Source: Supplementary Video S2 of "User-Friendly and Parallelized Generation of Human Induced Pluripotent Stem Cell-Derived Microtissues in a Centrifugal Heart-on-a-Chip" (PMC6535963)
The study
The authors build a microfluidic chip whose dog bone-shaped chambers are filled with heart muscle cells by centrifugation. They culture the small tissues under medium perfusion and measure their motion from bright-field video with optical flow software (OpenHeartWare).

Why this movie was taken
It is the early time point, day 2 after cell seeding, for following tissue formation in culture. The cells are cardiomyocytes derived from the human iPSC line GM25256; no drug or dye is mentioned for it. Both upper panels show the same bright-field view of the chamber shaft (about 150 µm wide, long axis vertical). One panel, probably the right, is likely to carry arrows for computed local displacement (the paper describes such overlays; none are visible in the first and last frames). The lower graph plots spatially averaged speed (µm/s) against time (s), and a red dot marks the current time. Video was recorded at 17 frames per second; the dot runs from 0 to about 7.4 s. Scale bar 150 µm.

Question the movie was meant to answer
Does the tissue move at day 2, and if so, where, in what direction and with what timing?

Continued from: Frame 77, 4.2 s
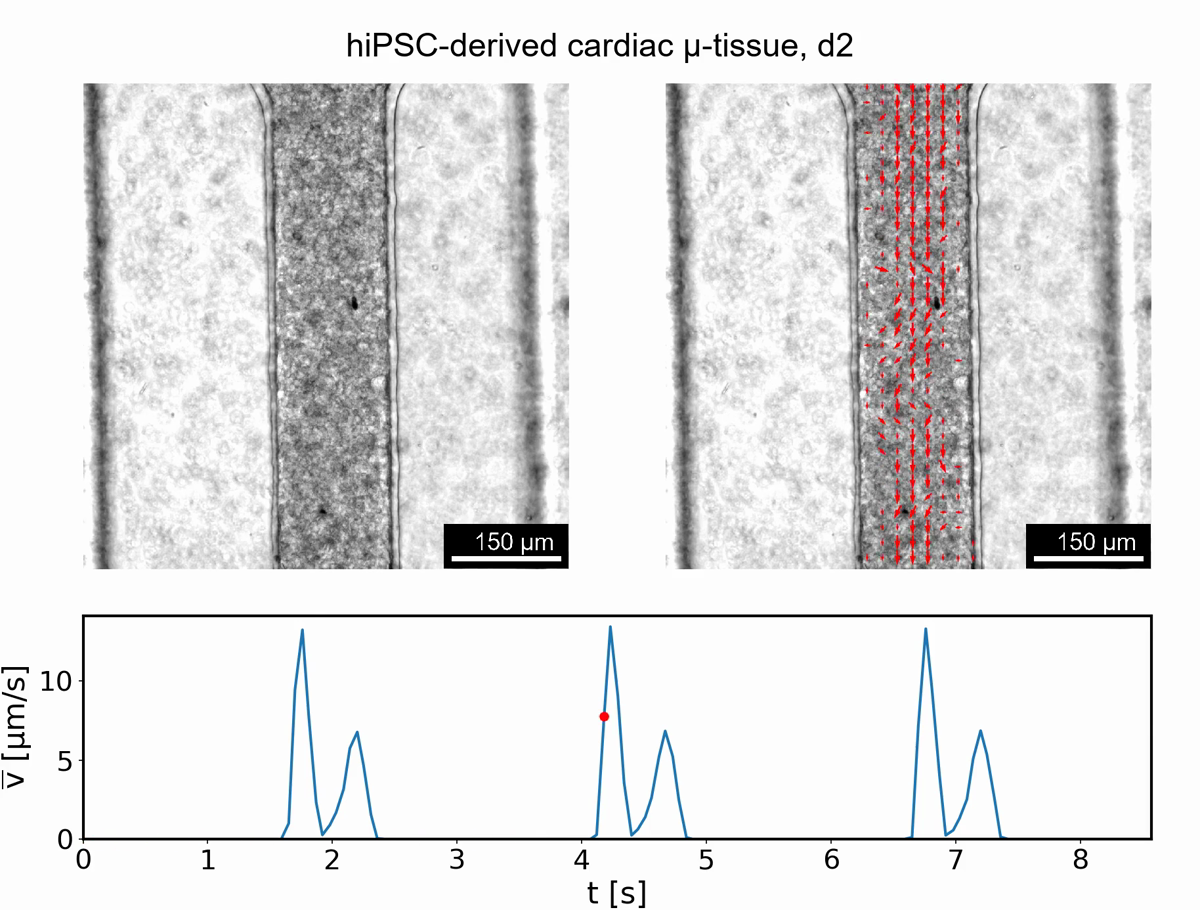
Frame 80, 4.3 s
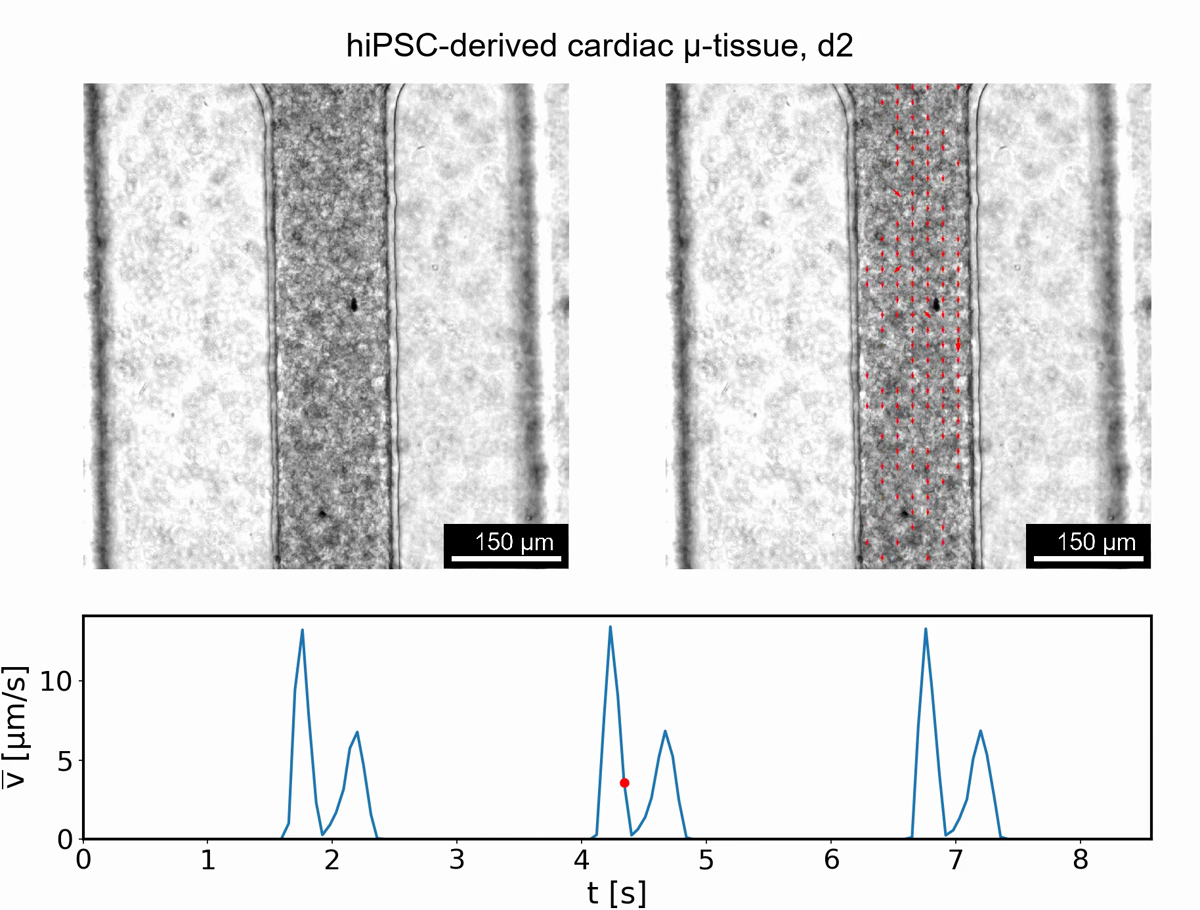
The tissue completes most of its second shortening stroke here. It peaks near 13 µm/s, almost exactly as in beat one, then slows to about 3.5 µm/s. Cells have moved about 1.4 µm on average, over 2 µm in the core, some four fifths of a full stroke that again comes to about 1.8 µm, so calcium release and force are probably well reproduced after a full diastolic refill.

The mid-shaft cells move obliquely up to peak speed, then nearly straighten at about 9 µm/s, faster than the upstroke moment when they were oblique. Their sideways travel thus belongs mainly to the accelerating phase; it is not undone, but held as an offset of nearly 0.5 µm. Earlier or stronger sideways pull, or a local attachment that yields first, could explain this. As the motion straightens, core cells on both sides move at similar speeds, so the stretch beyond this zone has probably stopped growing.

Slowing again leaves the largest remaining motion along the same wall at mid-shaft, supporting uneven attachment or force across the shaft.

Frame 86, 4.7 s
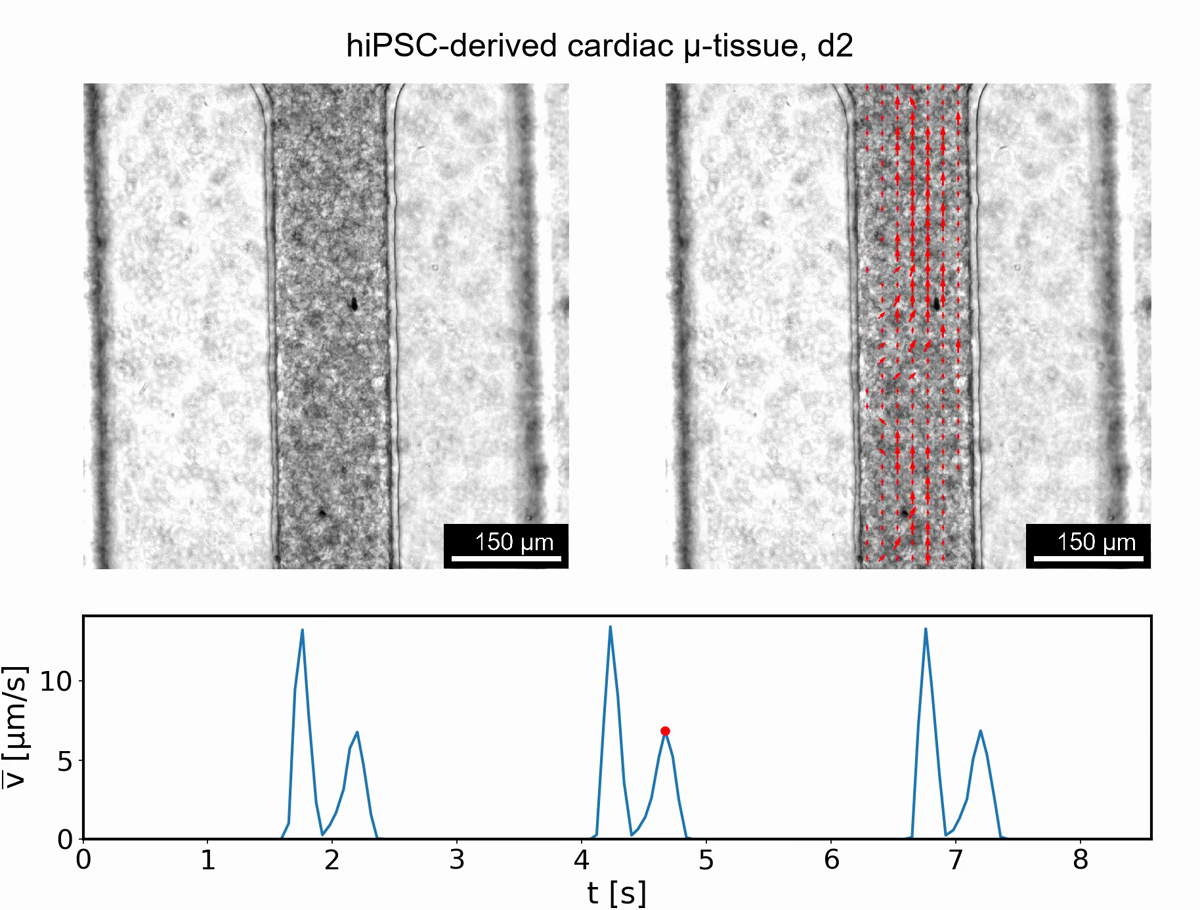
The tissue stops shortening and enters relaxation for the second time, repeating the first beat's sequence. It pauses for about one frame near 4.4 s, then its cells reverse toward the widening end, reaching nearly 7 µm/s. This build-up takes about 0.27 s, against roughly 0.1 s for contraction, which fits gradual cross-bridge detachment as calcium is cleared.

Relaxation does not start evenly. The last inward motion is at mid-shaft along one wall. Return begins in the upper core and, just past mid-shaft, toward the opposite wall, while the late-stopping side reverses about 0.1–0.2 s later. Cells there may hold calcium or force longer, though wall drag could also delay them.

Oblique, slow motion reappears at mid-shaft as the sideways offset unwinds, as it built up in contraction. Core cells on both sides now move faster, so the strains set up by contraction are probably being reversed: tissue above re-lengthens while tissue just beyond, which had been stretched, shortens. Only about a fifth of the mean inward displacement is recovered.

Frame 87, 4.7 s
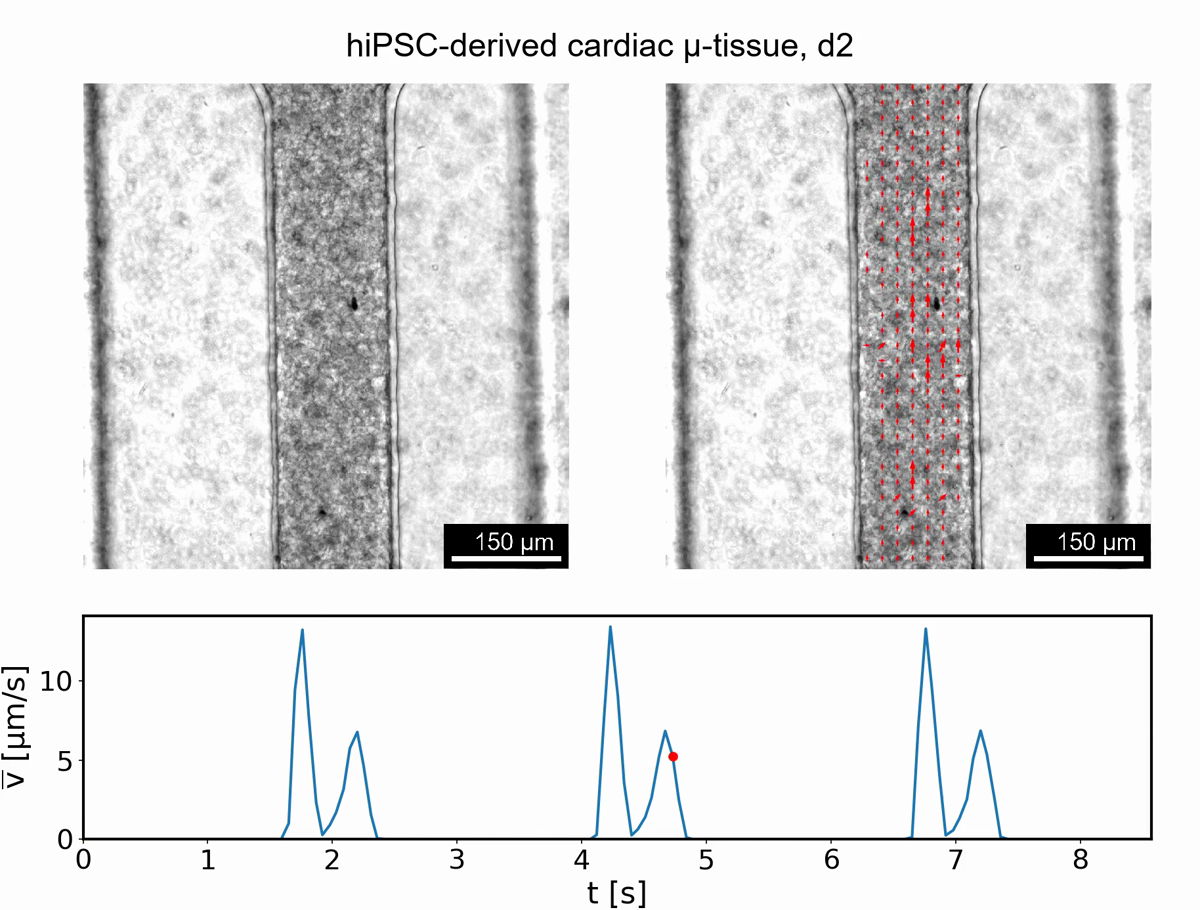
The tissue passes its fastest recoil and begins to decelerate while still lengthening toward the widening end. Within one frame, mean speed falls from nearly 7 to about 5 µm/s, and a little over 40% of the inward displacement is now recovered. Stretched cells, matrix and wall attachments are probably unloading, leaving less elastic force to drive the return.

Relaxation also evens out along the shaft. Core cells near the widening end slow most, while the mid-shaft cells that had lagged mostly straighten and now match or exceed their neighbours, especially off-centre toward one wall. The reversal of strain around this zone has probably slowed. As in contraction, its oblique motion belongs mainly to the accelerating phase: about two thirds of the sideways offset is already undone, ahead of the lengthwise return. That favours a local bend with its own elastic recoil over a fixed barrier. However, displacement marks come in only a few lengths and angles, so rounding exaggerates small differences, and the few sideways marks near the walls are probably noise.

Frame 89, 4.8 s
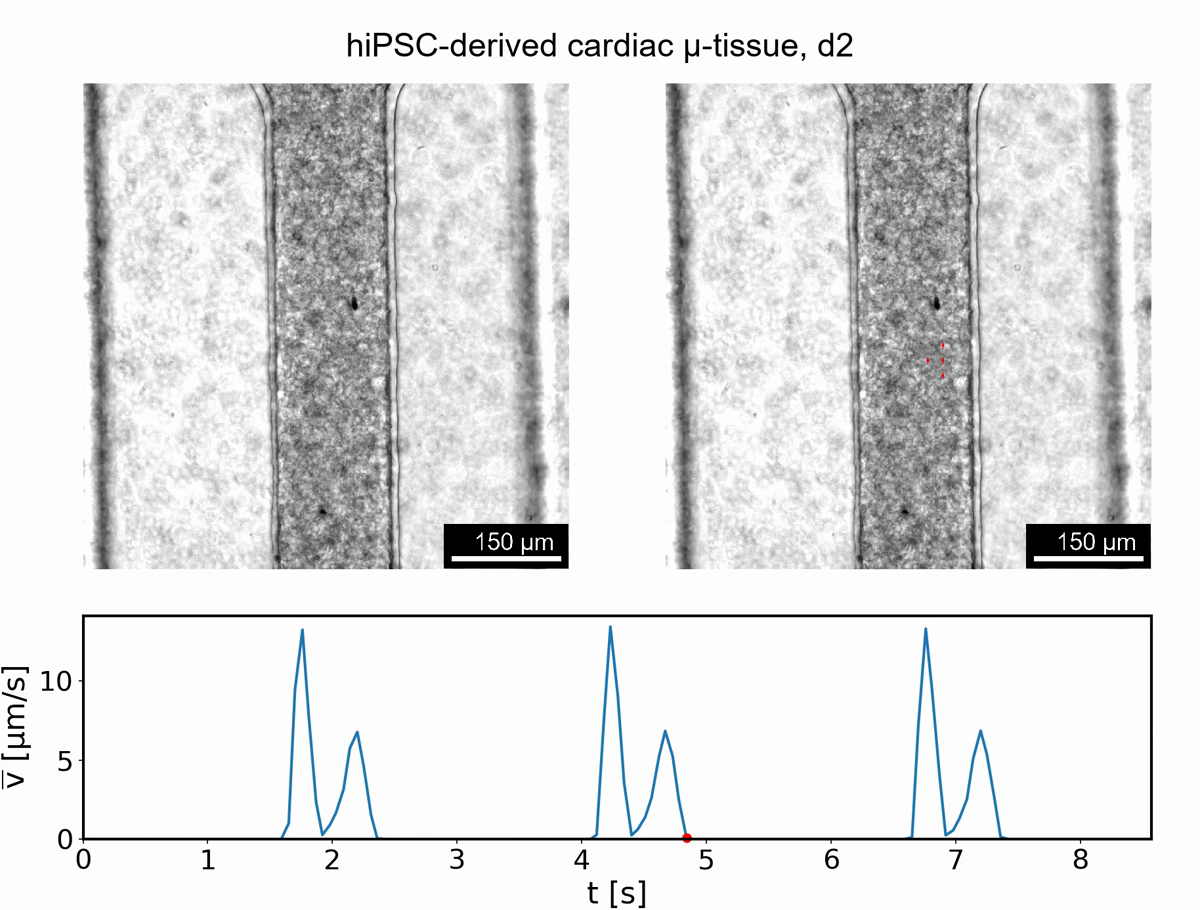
The tissue nears the end of its second relaxation and is re-entering diastole, about 0.7 s after the beat began. Mean speed falls from about 5 µm/s to nearly zero within two frames, as elastic recoil is probably spent and few cross-bridges still hold force.

Cells stop in a graded order. Motion fades first beside one wall and toward the far end. It persists in the core near the widening end and in a band from mid-shaft onward, off-centre toward the other wall. The last cells still marked as returning form a small patch in that band at mid-shaft, at about the level of the oblique zone. Cells that started late and stop late fit a local delay, from slower calcium clearance or viscous drag, better than a fixed barrier.

Recovery is not yet complete: about 80% of inward travel is regained here, and core cells still lie about 0.5 µm from rest. The last part of the return is too slow to register as speed, so relaxation has a slow tail rather than an abrupt end.

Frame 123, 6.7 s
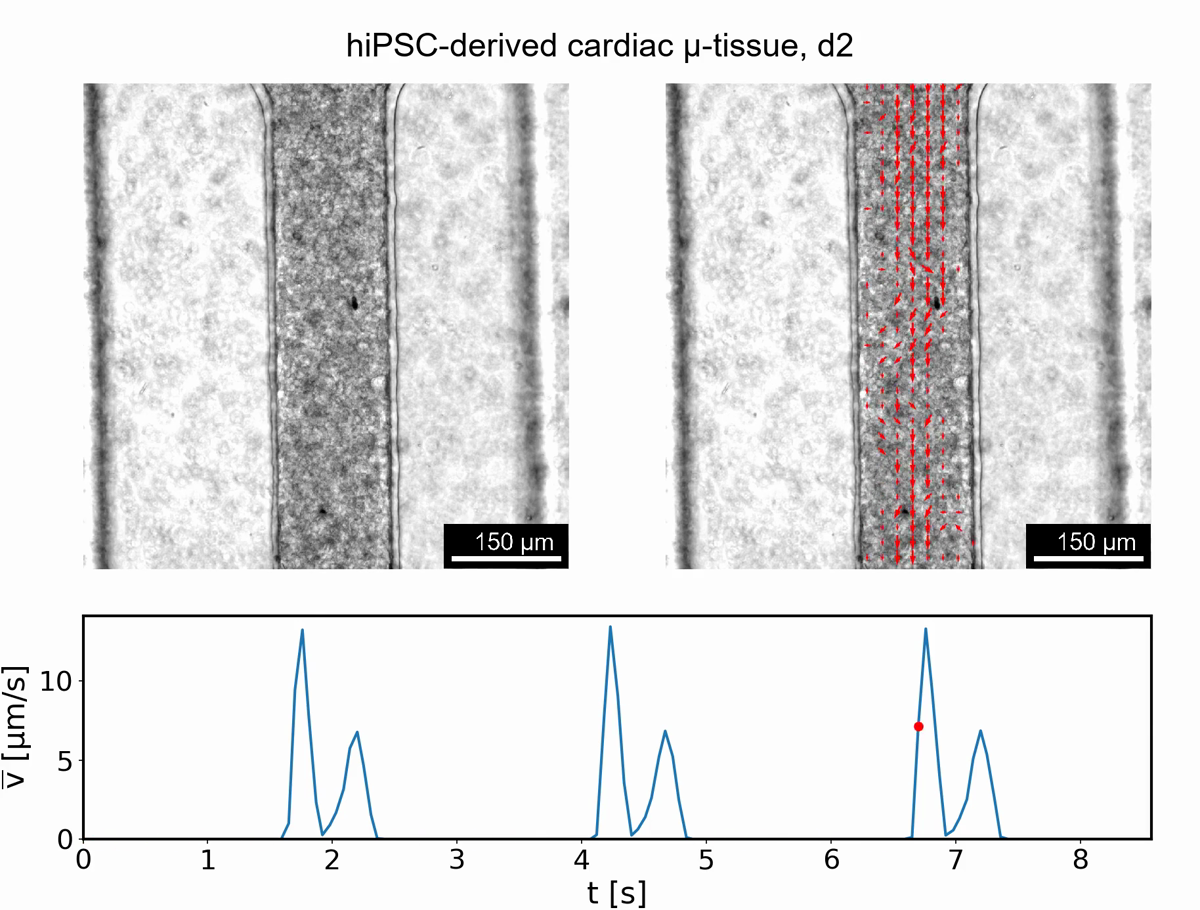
The tissue starts its third contraction after about 1.8 s of diastole, during which the speed trace reads zero, although core cells first crept the last 0.5 µm back to rest over about a second. Speed peaks fall 2.48 and 2.54 s apart, a difference of one video frame. Such regularity fits one dominant pacemaker region, where slow depolarisation probably resets after each beat, and the quiet intervals show no sign of a competing mechanical focus in this view.

Core cells again travel away from the widening end, averaging about 7 µm/s on the upstroke, while cells beside the walls barely move. The mid-shaft level is again slower and less orderly, with faster core cells beyond it. Its neighbouring marks tilt toward opposite walls in order rather than at random: cells at mid-shaft shift toward one wall and those just beyond toward the other, each by about 0.2–0.4 µm. A mark that seems to point backward is probably tracking noise, since no comparable patch of tissue moves that way. The sideways motion recurs in every beat, so a lasting local difference in attachment, force or cell direction is likely.

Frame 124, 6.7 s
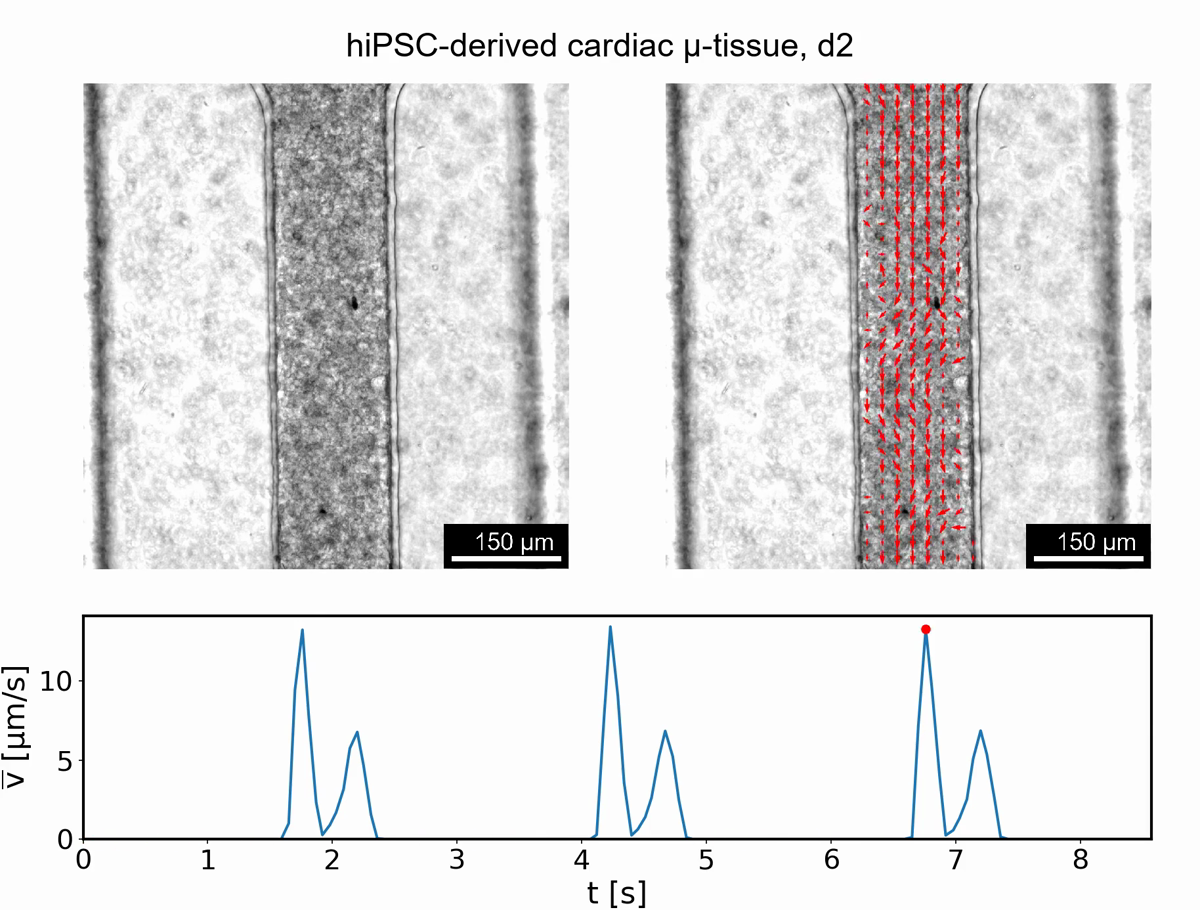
The tissue enters its fastest shortening of the third beat: mean speed nearly doubles within one frame, from about 7 to 13 µm/s over the coming 0.1 s, as rising calcium probably keeps recruiting cross-bridges faster than load builds up. The three peaks agree within a few percent, so excitation and calcium release are probably reproducible from beat to beat. The cells have barely left their resting position at this instant, so peak speed belongs to the early part of the stroke and again precedes full shortening.

The moving core broadens toward both walls, most clearly near the widening end, as faster neighbours probably drag wall-side cells along by shear. The outermost cells still lag, and a few stray marks there look like noise.

At mid-shaft, several neighbouring rows now tilt together toward one wall, and rows just beyond tilt back toward the other. A dark particle embedded at this level is carried the same way, toward the first wall, so the shaft tissue really bends sideways here as it is drawn along, perhaps around uneven attachment or obliquely pulling cells.

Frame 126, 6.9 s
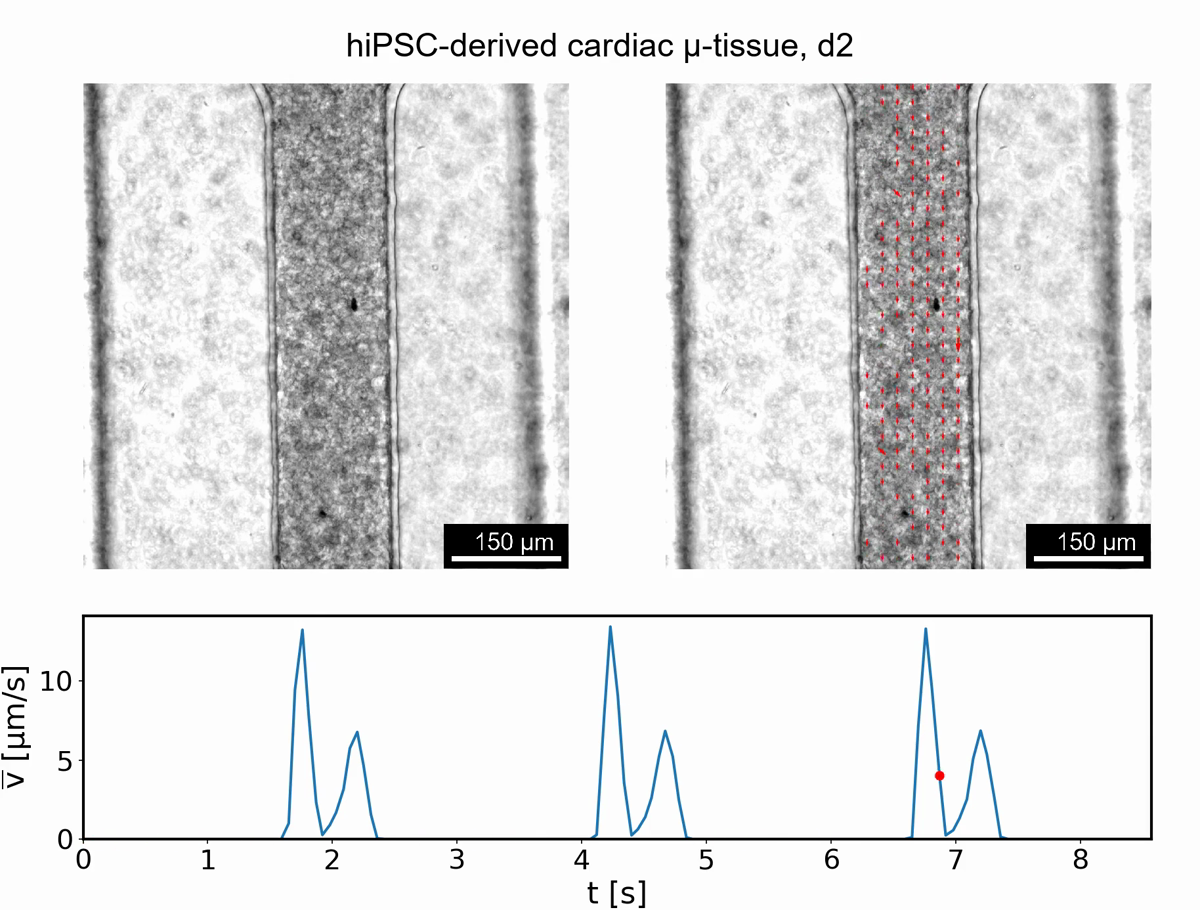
The tissue is in the later part of its third shortening stroke, braking as resisting load probably catches up with cross-bridge force. Mean speed falls from about 13 to 9.5 and then 4 µm/s, while the trace stays above zero, so the cells are still moving inward rather than relaxing. They have moved about 1.4 µm on average and 2.1 µm in the core, roughly three quarters of the stroke reached in earlier beats.

Slowing starts beside the walls and leaves a fast core. Motion then becomes nearly uniform, although the smallest displacement step may hide gradients. Cells at both ends of the view slow a little more than the rest, and the largest remaining motion lies along the same wall at mid-shaft as before. This third recurrence supports a lasting local difference in attachment or force.

Mid-shaft cells mostly straighten while still moving at about 9.5 µm/s, faster than during the oblique upstroke. They keep the sideways offset already gained, nearly 0.5 µm, so the bend is held under load rather than being a passing wobble. A fixed attachment or oblique pull could hold it; slow activation alone would not.

